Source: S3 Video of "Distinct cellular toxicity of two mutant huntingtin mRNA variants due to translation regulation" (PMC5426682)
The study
The HTT gene, mutated in Huntington's disease, makes two mRNAs that encode the same protein but carry a short or a long 3' untranslated region (3'UTR). The authors express the exon 1 fragment of huntingtin, with a normal (23) or expanded (145) glutamine tract, from mRNAs with either 3'UTR and compare what happens in cells.

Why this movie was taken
It is one of four movies, one per construct, made to follow protein synthesis. HEK293 cells were transfected with the 145-glutamine fragment fused to Kaede, with the short 3'UTR (pExon1Q145-Kaede-A). Kaede is green until 405 nm light turns it irreversibly red. About 24 h after transfection, existing Kaede was photoconverted for 2 min; green signal (488 nm excitation) was then imaged to report newly made fusion protein. Single green channel, confocal, 40X oil objective, one frame every 10 min for 8 h (49 frames). No clock or scale bar is visible in the frames checked.

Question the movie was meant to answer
How does the green signal in these cells change over time after photoconversion, how fast, and where in the cells?

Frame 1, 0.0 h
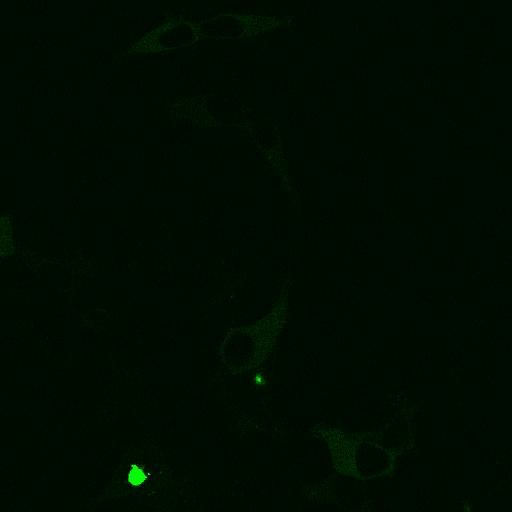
These HEK293 cells read a plasmid-derived mRNA with the short HTT 3'UTR, and their cytoplasmic ribosomes make exon 1 huntingtin with 145 glutamines fused to Kaede. The 3'UTR leaves the protein sequence unchanged but can affect mRNA stability, location and translation. Photoconversion resets the readout: older Kaede no longer reports here, so a later rise in green Kaede would reflect new synthesis and chromophore maturation, minus degradation and bleaching. Expanded polyglutamine is also known to self-assemble into inclusions, so protein may concentrate as well as accumulate.

At the start, most expressing cells hold little green Kaede, spread through the cytoplasm and into their tapered processes. Their nuclei are dark ovals, so the soluble fusion is largely excluded; Kaede is known to form tetramers, probably too bulky to pass nuclear pores easily. Levels differ between cells, as expected from uneven plasmid uptake. This faint pool is probably incompletely converted protein plus any made since conversion.

Two compact bodies are far brighter: a large one within a faint cell, and a smaller one beside a cell with diffuse signal. They are probably inclusions formed before conversion, dense enough to retain unconverted Kaede, though rounded or dying cell material could look similar. Without the red channel, conversion efficiency cannot be checked.

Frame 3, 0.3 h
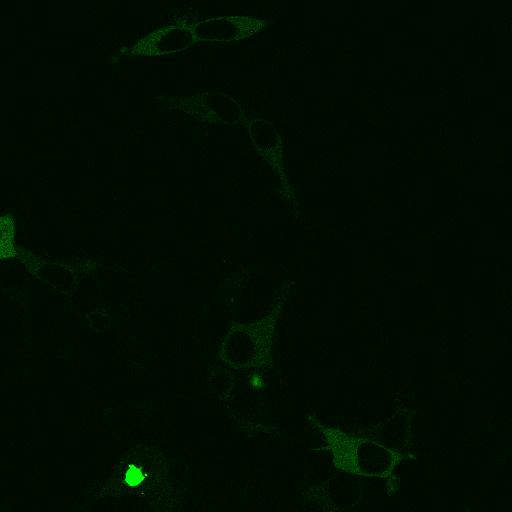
The cells are already refilling their cytoplasm with green Kaede fusion: signal rises by 10 min and again by 20 min in most expressing cells, though only slightly in the lone tapered cell beside the smaller compact body. The cell at the field edge gains most, and its dim neighbour becomes clear. Uneven gain probably reflects different plasmid and mRNA loads.

So early a rise need not all be new translation. Polypeptides made before the 405 nm pulse but still lacking a mature chromophore could not be converted, and would turn green now. A small focus shift may also contribute, since some nuclear outlines sharpen.

The added protein appears mainly as diffuse signal in cytoplasm and processes, with nuclei still dark, supporting nuclear exclusion of the soluble fusion. No new inclusion is evident. The large one widens slightly, its bright profile gaining about 14% in area, so it may already be capturing new fusion; its saturated core hides any gain in brightness. The brightest lower cell reshapes its edge into thin protrusions, so it is probably alive and motile.

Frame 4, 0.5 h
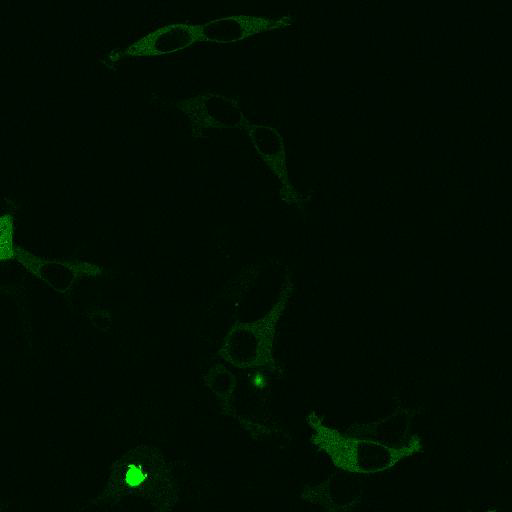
The cells keep adding green Kaede fusion to their cytoplasm at an unchanged pace: the gain over this 10 min matches each of the two before it, in the bright lower cell, the upper pair and the fainter middle pair alike. Absolute gains differ between cells, as expected from different mRNA loads, but none shows an early burst that fades. Such a constant rise fits continuous synthesis, with newly matured protein appearing as fast as fresh chains enter the maturing pool. Low producers are also emerging: the small cell beside the smaller compact body now shows a faint cytoplasmic ring around a dark nucleus, although a slight focus change could contribute.

The cells also change shape. The bright lower cell replaces its thin protrusions with broader, ruffled ends, and one cell of the middle pair redraws its tapered side. This probably reflects actin-driven edge remodelling, and diffuse fusion fills the new extensions. Both compact bodies persist and no new inclusion appears, so outside them the added protein still looks mostly soluble.

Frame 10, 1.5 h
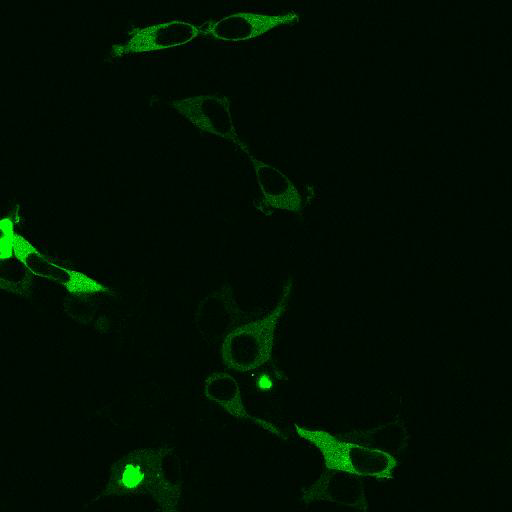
The cells are now clearly making new Kaede fusion: cytoplasmic green climbs over the hour in nearly every expressing cell, and roughly doubles in the bright lower cell and the middle pair. A rise this sustained is hard to explain by leftover immature chromophore alone, so ongoing translation from the short-3'UTR mRNA probably dominates. Rates differ widely. The edge cell nears detector saturation, and its once-dim neighbour brightens steeply, mostly after 1.0 h, overtaking the lower cell. Its narrowing may thicken the cytoplasm in the optical section and add to this.

Much new protein remains diffuse around dark nuclei, but the inclusions take a share. The large inclusion enlarges steadily, its bright profile growing about 30% between 0.5 and 1.5 h while its cell's cytoplasm also brightens, so that cell appears to synthesise and sequester at once. The smaller compact body becomes brighter and larger too, which retained unconverted Kaede alone would not explain, though better focus could contribute. Bright specks in one upper cell do not persist, so they are not stable inclusions.

Both upper and middle pairs draw apart while staying joined by thin processes, showing continued motility.

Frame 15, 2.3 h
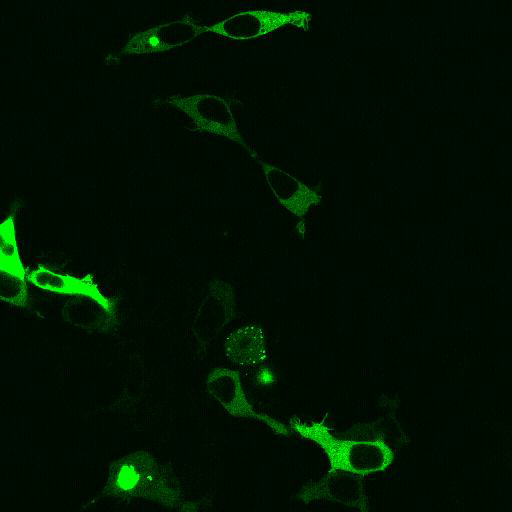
Expanded-polyglutamine fusion is now condensing in one cell while its neighbours keep accumulating it. In the left upper cell, a compact body appears beside the nucleus by 2.0 h and brightens, while the surrounding cytoplasm falls to about half its 1.7 h level by 2.3 h; its partner stays bright and diffuse. This fits nucleated polyglutamine assembly, with a growing inclusion drawing soluble protein out of the cytosol. Lower diffuse green here therefore need not mean less translation.

The lone tapered cell retracts its process and rounds between 2.0 and 2.2 h, while its nuclear outline fades and many peripheral puncta appear. Rounding with loss of the nuclear boundary suggests mitotic entry, though stress could also round it; the puncta may be small assemblies or fusion on mitotic membranes.

Synthesis probably continues elsewhere: the edge cell's neighbour separates from it and approaches saturation, and the middle pair brightens by about half. The large inclusion keeps enlarging and gains a lasting satellite focus from 1.8 h. The smaller compact body is largest at 2.0 h, then blurs and dims at 2.3 h beside the rounding cell. Its previous hour of growth still favours recruitment; the blur is probably a shift out of focus.

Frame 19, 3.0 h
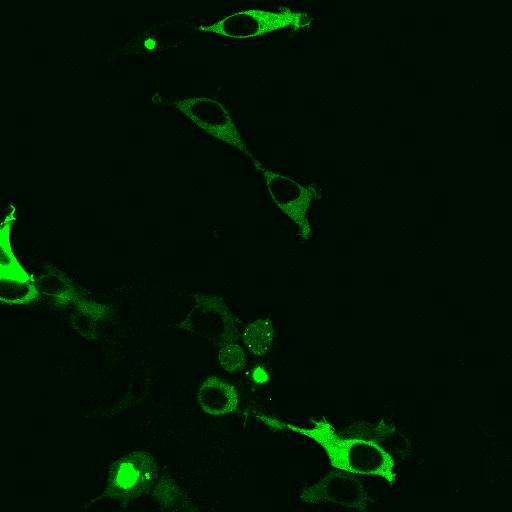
Soluble Kaede fusion is being lost abruptly from a second cell, into an inclusion that is just coming into view. The edge cell's neighbour stays near saturation to 2.7 h, dims by 2.8 h and is faint at 3.0 h, when a blurred, compact bright body stands beside its nucleus. The blur suggests the body lies mostly above or below the optical section. The adjacent edge cell remains bright enough to argue against general bleaching or focus loss. High concentration favours polyglutamine nucleation, and this cell was among the brightest. In the left upper cell, the inclusion persists as the cytoplasm empties almost completely, about an hour after the body appeared, strengthening the sequestration reading.

The rounded punctate cell divides: two daughters appear by 2.8 h. Both inherit puncta, which are fewer by 3.0 h, so these may be transient or have left the plane. Their fairly even fill fits mixing after nuclear-envelope breakdown.

The tapered cell below them now rounds, nucleus still dark, perhaps entering mitosis. Elsewhere, the middle pair and the bright lower cell keep gaining, the latter nearing the detector's ceiling, and the smaller compact body is again bright and somewhat larger.

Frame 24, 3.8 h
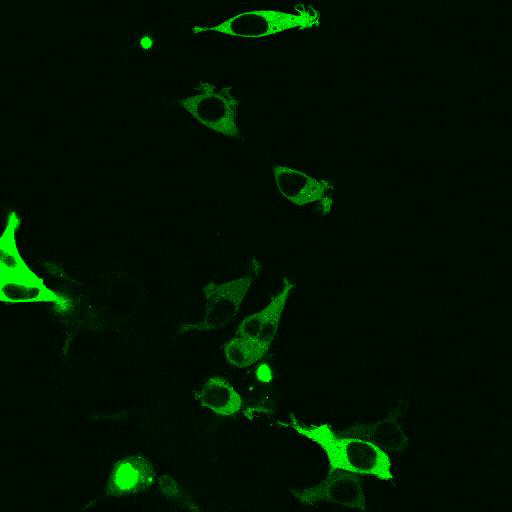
The divided cell's daughters re-enter interphase, rebuilding nuclei that again exclude the Kaede fusion. Their even fill gives way to dark nuclear areas from about 3.2 to 3.5 h, while both flatten and one grows a long process. Nuclei reassembling around compact chromatin would shut cytosolic protein out, and the nuclear export signal in huntingtin's N-terminal 17 residues [PMC11753208] may help keep it out. The puncta disappear, so they were transient, not stable inclusions. One daughter shows two dark lobes, perhaps a misshapen nucleus.

The edge cell's neighbour drains almost to background by 3.3 h, leaving its inclusion isolated at 3.2 h. This body then brightens, probably by rising into focus and capturing protein, until the lower edge cell's process reaches it from about 3.5 h and partly hides it. The left upper cell is also emptied, yet its inclusion still gains signal slightly, as expected if new fusion is captured soon after it is made.

Elsewhere, accumulation continues: the lower of the two cells at the edge reaches saturation as its nucleus narrows, and the middle pair brightens although its bridge is lost. The rounded tapered cell keeps its nucleus and ruffles, weakening my mitosis suggestion.

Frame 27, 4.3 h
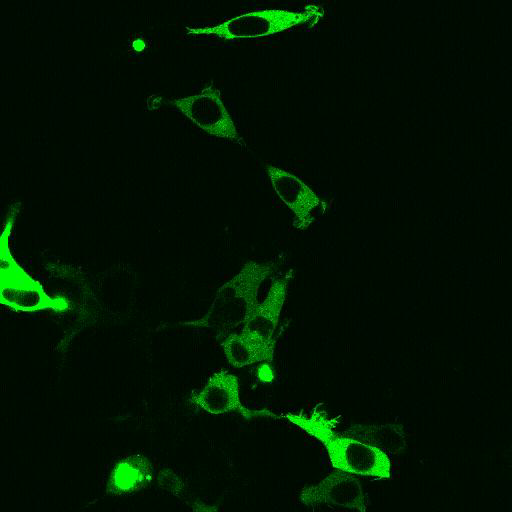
Diffuse Kaede fusion keeps rising in cells that are not saturated: the middle pair, the rounded tapered cell and the fainter cells each gain about 10 to 20% over this half hour. The bright lower cell and edge cells look constant only because they sit at the detector's ceiling, so their flat signal is not evidence of balanced synthesis and loss. No new inclusion forms. The large one and the left upper one continue to enlarge.

The drained neighbour's inclusion now forms the bright bulb where the lower edge cell's process ends, still overlapping it. Faint cytoplasm there extends and reshapes processes, becoming slightly clearer by 4.3 h, which fits a living cell rather than leakage from a dying one. The dark nucleus beyond lies well away from the neighbour's last nuclear position, so a separate low producer probably overlaps it.

The rounded tapered cell stretches a process toward the bright lower cell without dividing, so its rounding was probably motility, not mitotic entry. The faint cell that has lain beside the divided cell since early on spreads widely around a large nucleus, next to the two daughters. The middle pair's processes meet again at 4.0 h, then thin, so their bridge was not permanently lost at 3.8 h.

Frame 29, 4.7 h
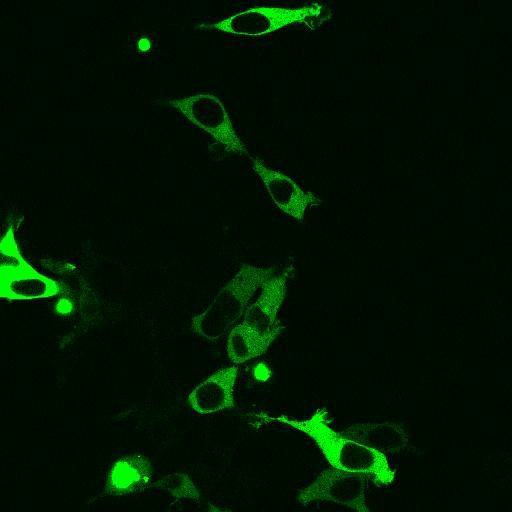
The drained neighbour's inclusion separates again from the saturated cell that overlapped it. As the lower edge cell withdraws its process, the bulb at its tip resolves into a compact, very bright sphere, touching the process at 4.5 h and standing apart by 4.7 h. It has barely moved since it first appeared beside the neighbour's nucleus at 3.0 to 3.2 h, when that cell was draining, and it still lies against faint cytoplasm. This continuity makes it an inclusion of the drained cell rather than a fragment shed by the retracting process, and supports sequestration of that cell's soluble Kaede fusion. A small bright spot also appears near the neighbour's upper process, too new to call an inclusion.

Elsewhere, diffuse fusion changes little over these 20 min, while the large inclusion keeps enlarging and the dim cell beside it becomes clearer as it spreads. Motility continues: the faint cell next to the two daughters and the rounded tapered cell retract processes, the bright lower cell extends one, and the middle pair draws back together.

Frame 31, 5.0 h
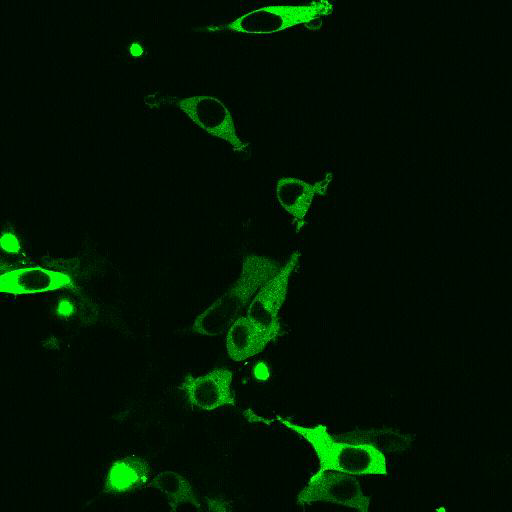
The upper edge cell is condensing its Kaede fusion into an inclusion, and this time both sides of the exchange are visible. Its cytoplasm is saturated at 4.7 h. By 4.8 h a compact body stands out within dimmer cytoplasm, and by 5.0 h only faint diffuse signal surrounds it. The adjacent lower edge cell stays bright, which argues against bleaching or focus loss. Expanded polyglutamine probably nucleated late, after soluble protein had built up, then recruited most of the pool within 10 to 20 min. In neuron-like cells, exon 1 inclusions likewise grow within minutes to tens of minutes at high expression [PMC4785097]. Saturation could have hidden a small earlier seed. This strengthens the sequestration reading for the drained neighbour, whose sphere persists; the bright spot near its upper process does not, so it was no stable inclusion.

Elsewhere, unsaturated cells change by no more than about 10% over these 20 min. The middle pair separates again, and the rounded tapered cell puts out ruffles. The bright lower cell's process tip becomes a nearly detached, dimmer segment, either a shed fragment or one still tethered by a thin strand.

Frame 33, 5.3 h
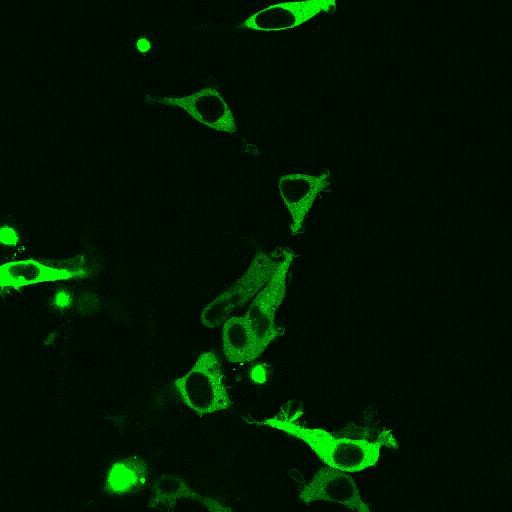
The cells mainly remodel their edges while soluble Kaede fusion continues a slow rise: the middle pair and the faint cell beside the daughters each gain about 5 to 10% over these 20 min, though the rounded tapered cell does not. The bright lower cell, clipped at the detector's ceiling, cannot show further gain. It puts out fine spikes along its process by 5.2 h and a ribbed fan by 5.3 h, as it seems to ruffle its opposite end. These shapes suggest actin filopodia growing into a lamella. The dim tip segment collapses into a thin strand joined to the process, so it was probably tethered, not shed.

The rounded tapered cell spreads around a larger nuclear profile. Curled ruffles along its margin at 5.2 h are followed by small dark holes in the cytoplasm at 5.3 h, perhaps macropinosomes that exclude the fusion.

Existing inclusions persist, and the upper edge cell's cytoplasm stays depleted, supporting lasting sequestration. The lower edge cell lengthens again and shows a bright spot against its nucleus at 5.3 h. It could be an early inclusion or simply thicker cytoplasm indenting the nucleus; one frame cannot decide.

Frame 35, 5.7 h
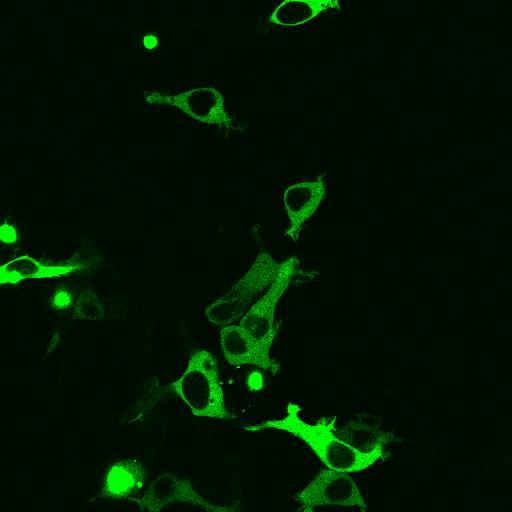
The lower edge cell is starting to lose soluble Kaede fusion, while other cells remodel their edges. Its nucleus stays indented by the bright perinuclear patch at 5.5 h, when process and cytoplasm are still near saturation. By 5.7 h the process and the rim around the nucleus have dimmed while the patch stays saturated. This favours an early inclusion beginning to draw in the pool, although narrowing of the cell could contribute.

Beside the drained neighbour's persistent sphere, a faint cytoplasmic ring surrounds a dark nucleus. It could be the neighbour, alive with a small soluble pool, or the low producer that lay beneath it earlier. The rounded tapered cell, the faint cell beside the daughters and the cell below the bright lower cell gain 10 to 15%, so synthesis continues.

The bright lower cell consolidates its fan into a stout branch by 5.5 h, then puts out new spikes elsewhere. Faint cytoplasm around a separate nucleus behind it shows that some of what I called its ruffling belonged to a low-expressing neighbour. The rounded tapered cell elongates, and one cytoplasmic hole enlarges, consistent with a macropinosome growing or fusing, or another vacuole.

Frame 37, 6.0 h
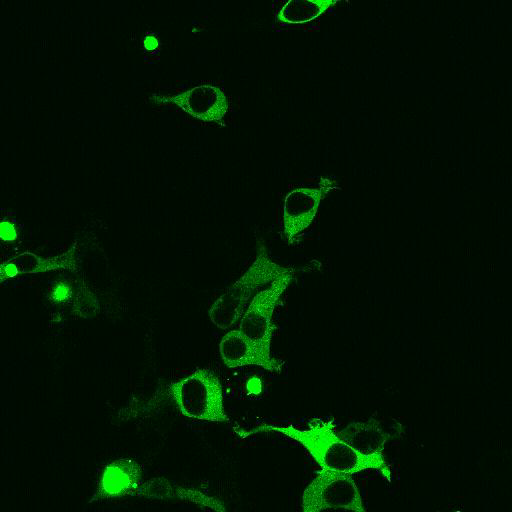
The lower edge cell is now clearly condensing its Kaede fusion into an inclusion. By 5.8 h a compact body stands out beside its nucleus while the cytoplasm and process dim further, and by 6.0 h a bright sphere sits in cytoplasm far below its former near-saturation. Other bright cells hold their diffuse signal, and the rounded tapered cell and the cell below the bright lower cell even gain, arguing against bleaching or focus loss. As in the upper edge cell, assembly probably recruited most of the soluble pool quickly, here within about 30 min of the first dimming, long after the protein had built up. That delay suggests rare nucleation followed by fast growth.

High concentration seems to favour condensation without guaranteeing it: the bright lower cell stays diffuse, as it folds its stout branch back into ruffles and extends its long process. The rounded tapered cell loses its cytoplasmic holes as it contracts, so these were probably transient vesicles, unless they left the plane.

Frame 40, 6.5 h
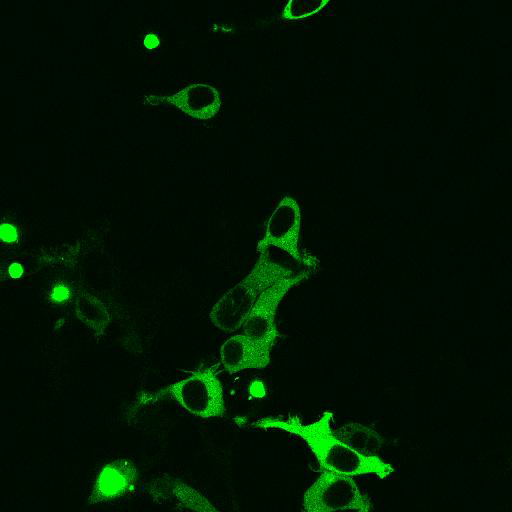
The lower edge cell finishes emptying its cytoplasm into its inclusion. Much diffuse Kaede fusion remained around its nucleus at 6.0 h. It fades through 6.2 and 6.3 h and only ragged traces remain by 6.5 h, while the sphere persists. The collapse took tens of minutes and any new synthesis has not visibly refilled the pool, so capture probably outpaces translation, although spreading or a shift out of the section could add to the fading. All three cells at this edge now pair a bright sphere with depleted cytosol, so diffuse green there no longer reports how much protein they made.

Other cells keep or slightly raise their diffuse signal, the cell below the bright lower cell by about 10%, with no new inclusion. The lower member of the middle pair migrates to the cluster around the daughters, touching their faint neighbour by 6.3 h and also the upper daughter's process by 6.5 h, around a gap. The rounded tapered cell sprouts filopodia-like spikes and a process. The two daughters lie pressed together, each with its own rounded nucleus, so their boundary is hard to see.

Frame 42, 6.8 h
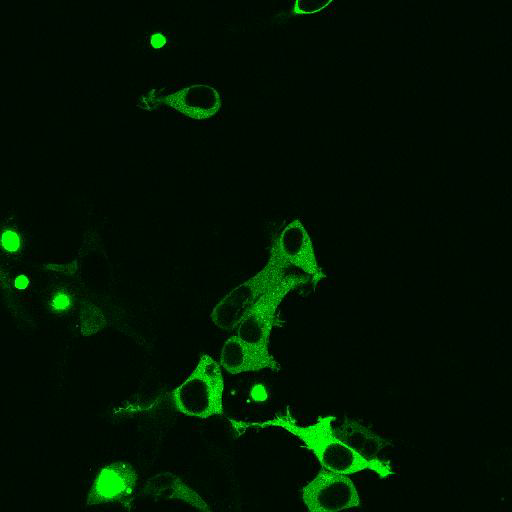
The cells slowly add diffuse Kaede fusion, about 5 to 8% in the unsaturated cells over these 20 min, while remodelling their contacts. No new inclusion forms, and the established spheres persist beside depleted cytosol. The ragged traces among the edge cells smooth into a small sheet by 6.7 h, as living cytoplasm respreading would. In the faint cell beside the neighbour's sphere, the ring around a dark nucleus gives way to an even patch by 6.8 h, more likely a section passing above or below the nucleus than fusion entering it.

The migrating middle-pair cell broadens its contact with the faint cell next to the daughters as the gap between them shrinks to a slit. The rounded tapered cell replaces its spikes with a blunt protrusion by 6.7 h. A round vacuole inside it excludes the fusion and enlarges slightly, perhaps another macropinosome, while its opposite process thins into a beaded strand. The bright lower cell stays diffuse and splays its process tip close to that cell.

Fine strands across the large nucleus of the faint cell persist but change shape, possibly cytoplasm caught in nuclear-envelope folds.

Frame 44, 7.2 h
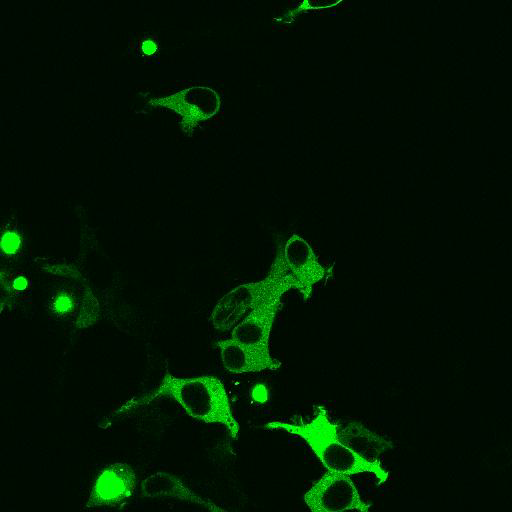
The cells show no new established inclusion, and most of the visible change is in motility and contact, while diffuse Kaede fusion still rises in some: the cell below the bright lower cell gains about 10% in 20 min. The rounded tapered cell sends a process toward the bright lower cell, and the two tips meet at 7.0 h. By 7.2 h the bright cell's process has shortened and they stand apart. This resembles contact-induced retraction, though one encounter cannot show cause. Small vacuoles that exclude the fusion now line both processes, while the tapered cell's earlier one is gone. Its opposite beaded strand refills into a continuous process.

The upper diffuse cell broadens a ruffled lobe beside an indented nucleus, with a brighter perinuclear patch from 7.0 h. This could be thick cytoplasm or an early seed, as in the lower edge cell, but the cytoplasm is not depleted. The left upper and large inclusions are clearly larger than in the first hours, the former although its own cytoplasm has long been almost empty, so it is probably capturing fusion as it is made. Among the edge spheres, faint cytoplasm respreads without regaining its former brightness, consistent with continued capture.

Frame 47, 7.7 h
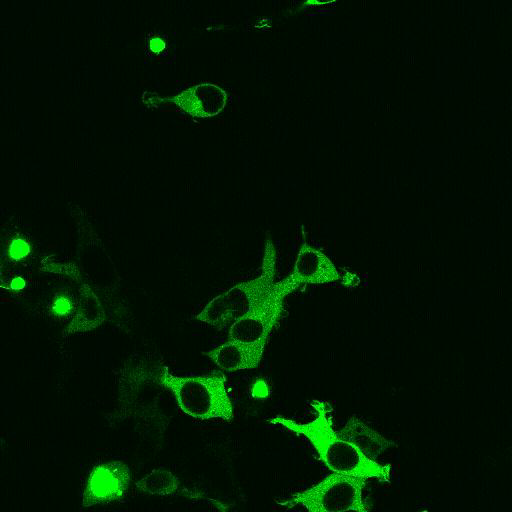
The cells mostly hold their diffuse Kaede fusion this half hour, although the cell below the bright lower cell still gains about 12%, so synthesis has not stopped everywhere. The upper diffuse cell withdraws its ruffled lobe by 7.5 h and rounds up, leaving one process with a curled tip. Its perinuclear patch broadens as the nuclear indentation eases, and its cytoplasm is not depleted, which favours thick cytoplasm over an early seed.

The rounded tapered cell retracts its long process between 7.3 and 7.7 h and loses its vacuoles, while briefly touching the lower daughter at 7.5 h. In the faint cell beside the daughters, the nuclear strands gather at one side, leaving the rest dark. They move like folds or overlying cytoplasm, not a fixed nuclear aggregate.

Near the spheres, the faint cell shows a dark nucleus again, supporting the section-shift reading at 6.8 h. A small round body appears next to it at 7.3 and 7.5 h and blurs by 7.7 h; it may be an inclusion drifting out of focus or a rounded fragment. Very faint cytoplasm also appears beside the retracting process, probably a low producer spreading into focus, though slow synthesis could contribute.

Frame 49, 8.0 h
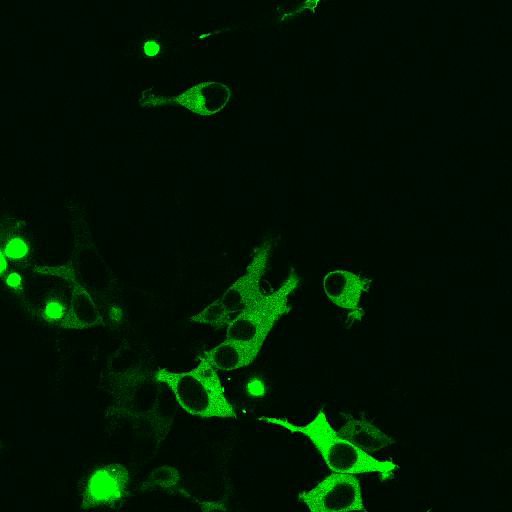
The cells end the recording with diffuse Kaede fusion at or near its highest level where it has stayed soluble, and far lower in cells that formed inclusions. Every unsaturated diffuse cell followed is brighter than at 5.0 h, from about 20% in the migrating cell to twofold in the cell below the bright lower cell. Green therefore rose throughout, slowing in several cells, and collapsed abruptly only where inclusions nucleated. The left upper and large inclusions kept growing, so protein made after assembly was probably captured there and is missed by diffuse signal alone.

Another bright body enters at the edge near the spheres from 7.8 h, probably an inclusion moving into view. The small round body near the neighbour's sphere, blurred since 7.7 h, returns sharper and brighter at 8.0 h, so it probably drifted in focus; a small inclusion or a rounded fragment would both fit.

The migrating middle-pair cell still touches the upper daughter's process tip at 7.8 h and is free by 8.0 h, with ruffles opposite its nucleus, so that contact was transient. The tapered cell touches the lower daughter again. The faint cell's large nuclear area now appears as smaller dark lobes, suggesting a folded or lobed nucleus, or a shifted section.

